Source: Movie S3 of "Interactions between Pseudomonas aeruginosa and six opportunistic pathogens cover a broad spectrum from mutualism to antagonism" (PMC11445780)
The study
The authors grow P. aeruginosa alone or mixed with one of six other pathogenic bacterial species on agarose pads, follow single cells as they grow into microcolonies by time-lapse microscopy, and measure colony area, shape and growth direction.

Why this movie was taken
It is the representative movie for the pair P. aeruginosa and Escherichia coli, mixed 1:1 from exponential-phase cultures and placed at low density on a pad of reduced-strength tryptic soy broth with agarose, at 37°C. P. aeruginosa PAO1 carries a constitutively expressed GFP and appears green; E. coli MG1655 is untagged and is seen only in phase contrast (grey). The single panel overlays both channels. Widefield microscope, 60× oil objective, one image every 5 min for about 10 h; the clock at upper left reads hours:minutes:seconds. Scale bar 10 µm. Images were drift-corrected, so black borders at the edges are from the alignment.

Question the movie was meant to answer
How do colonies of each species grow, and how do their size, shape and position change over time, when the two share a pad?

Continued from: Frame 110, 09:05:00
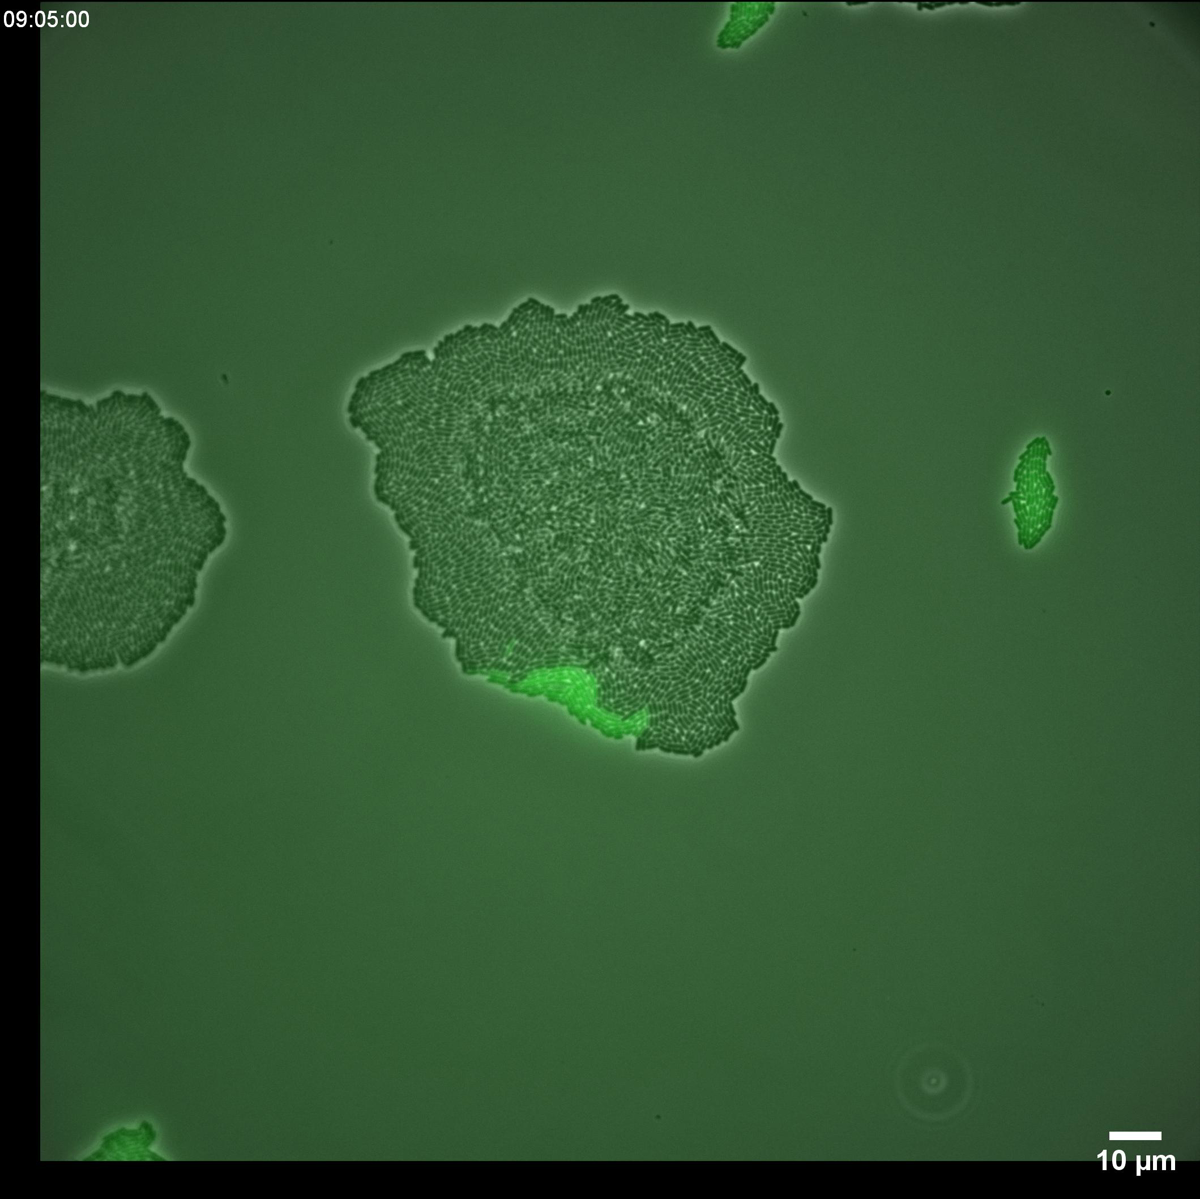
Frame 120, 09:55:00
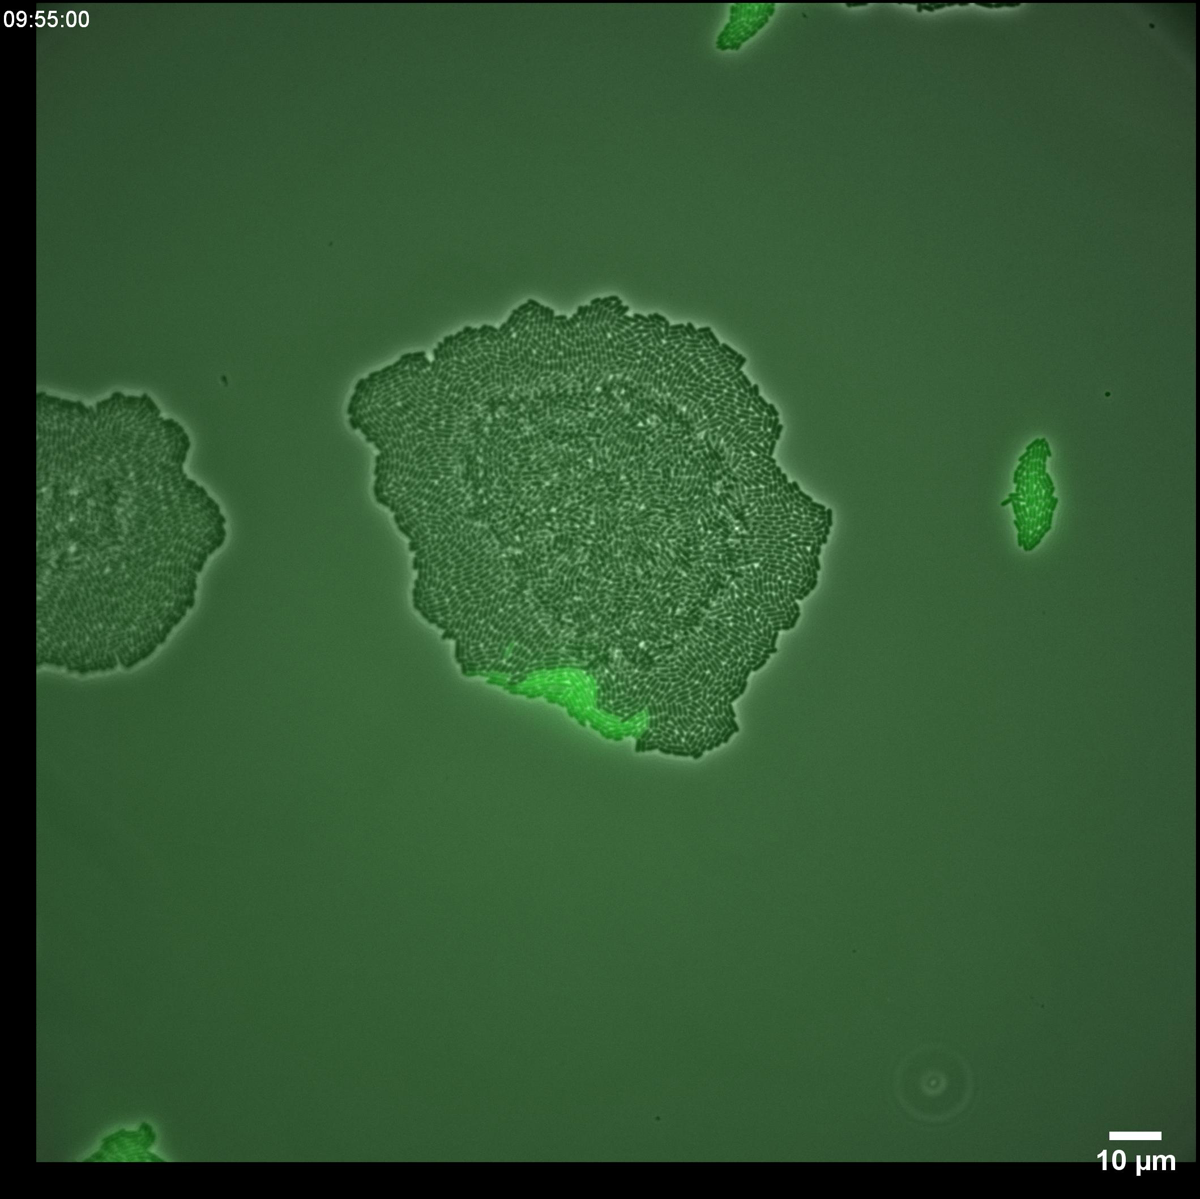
Both species remain in stationary phase to the end of the movie. Over these 50 minutes no colony visibly spreads, loses cells or shifts its border, and the rod jutting from the isolated *P. aeruginosa* colony still has not moved away. The arrest has now outlasted the main growth phase, so any slow metabolism that continues is not producing visible growth.

The final areas help separate two kinds of competition. The *P. aeruginosa* strip pressed against *E. coli* covers about a third more area than the untouched colony, but its founder pair started with nearly twice the area. Since contact, the strip has gained about a third and the untouched colony about half, so contact reshaped and displaced *P. aeruginosa* at little or no measurable cost in area, as far as one colony of each can show. The central *E. coli* colony covers nearly thirty times the strip's area. It was only about seven times larger when *P. aeruginosa* stalled around 02:15, so most of the final gap comes from the two further hours that *E. coli* kept growing, not from its faster doubling alone. What held back *P. aeruginosa* is still unidentified. Even the isolated colony shared the pad with *E. coli*, so diffusible inhibition cannot be excluded without single-species pads.

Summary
Both species build clonal microcolonies by elongating and dividing under agarose, and crowded daughters push one another outward. From separate founders at 00:00, *E. coli* doubled every 20–24 min and *P. aeruginosa* about every 32 min; the central *E. coli* bundle buckled, folded and filled into a sheet, while *P. aeruginosa* formed small aligned spindles. Between about 02:05 and 02:20, just before contact, both fully visible *P. aeruginosa* colonies almost stopped and their GFP began to fall; *E. coli* faltered briefly and recovered. The central colonies met between 02:20 and 02:30. By 02:55–03:40, *E. coli* growth had pushed, turned and flattened the *P. aeruginosa* colony into a peripheral strip, trapping a few cells in its own edge. From about 03:15 the *E. coli* interior became disordered, probably forming a second layer as compressed cells left the plane.

*P. aeruginosa* then grew only slowly, touched or not. *E. coli* slowed from about 03:15, and all visible colonies had nearly stopped by 04:30–04:55, suggesting depletion or acidification of the shared pad. Arrangements then held to 09:55, without visible lysis, invasion or dispersal, so the final sizes were set during growth.

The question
The movie answers the descriptive question clearly for this field. *E. coli* spread from a pair into a lobed sheet up to about 100 µm across, nearly thirty times the area of the neighbouring *P. aeruginosa* (00:00, 02:55, 04:55). Contact changed *P. aeruginosa* shape and position, from a spindle to a bent strip on the *E. coli* margin (02:55 to 04:55), but the untouched colony ended no larger. Nothing important visibly changed from 04:55 to 09:55.

It only partly shows whether the species affect each other's growth. Contact had little or no measurable area cost for *P. aeruginosa*, and its stall came before contact, far from *E. coli* as well as near it. Without single-species pads or replicates, shared depletion and diffusible inhibition cannot be separated.

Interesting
1. *P. aeruginosa* stalled abruptly around 02:15, about two hours before *E. coli* stopped, even without contact, as *E. coli* briefly slowed. An intrinsic limit is unlikely: in the same paper's movie with slow-growing *B. cenocepacia*, *P. aeruginosa* keeps doubling about every 33 min for more than 4 h, whereas beside fast-growing *K. pneumoniae* it stalls near 01:50. Oxygen shortage, a nutrient running out, *E. coli* acid or another diffusible inhibitor could explain this. I am confident of the timing, but not the cause. Single-species pads, oxygen and pH sensors, buffering, or nitrate as an alternative electron acceptor would test it.

2. Two *E. coli* colonies developed disordered cores within about 15 minutes of each other (03:15 and 03:30), one without visible *P. aeruginosa* contact. This fits compression-driven layering, which in other *E. coli* colonies under agarose starts near the centre and slows outward spread (PMC4208374). I am moderately confident; confocal imaging of labelled cells and pads of different stiffness would test it.

3. *P. aeruginosa* cells trapped in the *E. coli* edge kept GFP and position for hours. Their retained GFP suggests largely intact envelopes and little lytic killing, but not viability. I am confident of persistence only; viability dyes, transfer to fresh medium, and type VI-deficient or type VI-armed partners would test survival and attack.

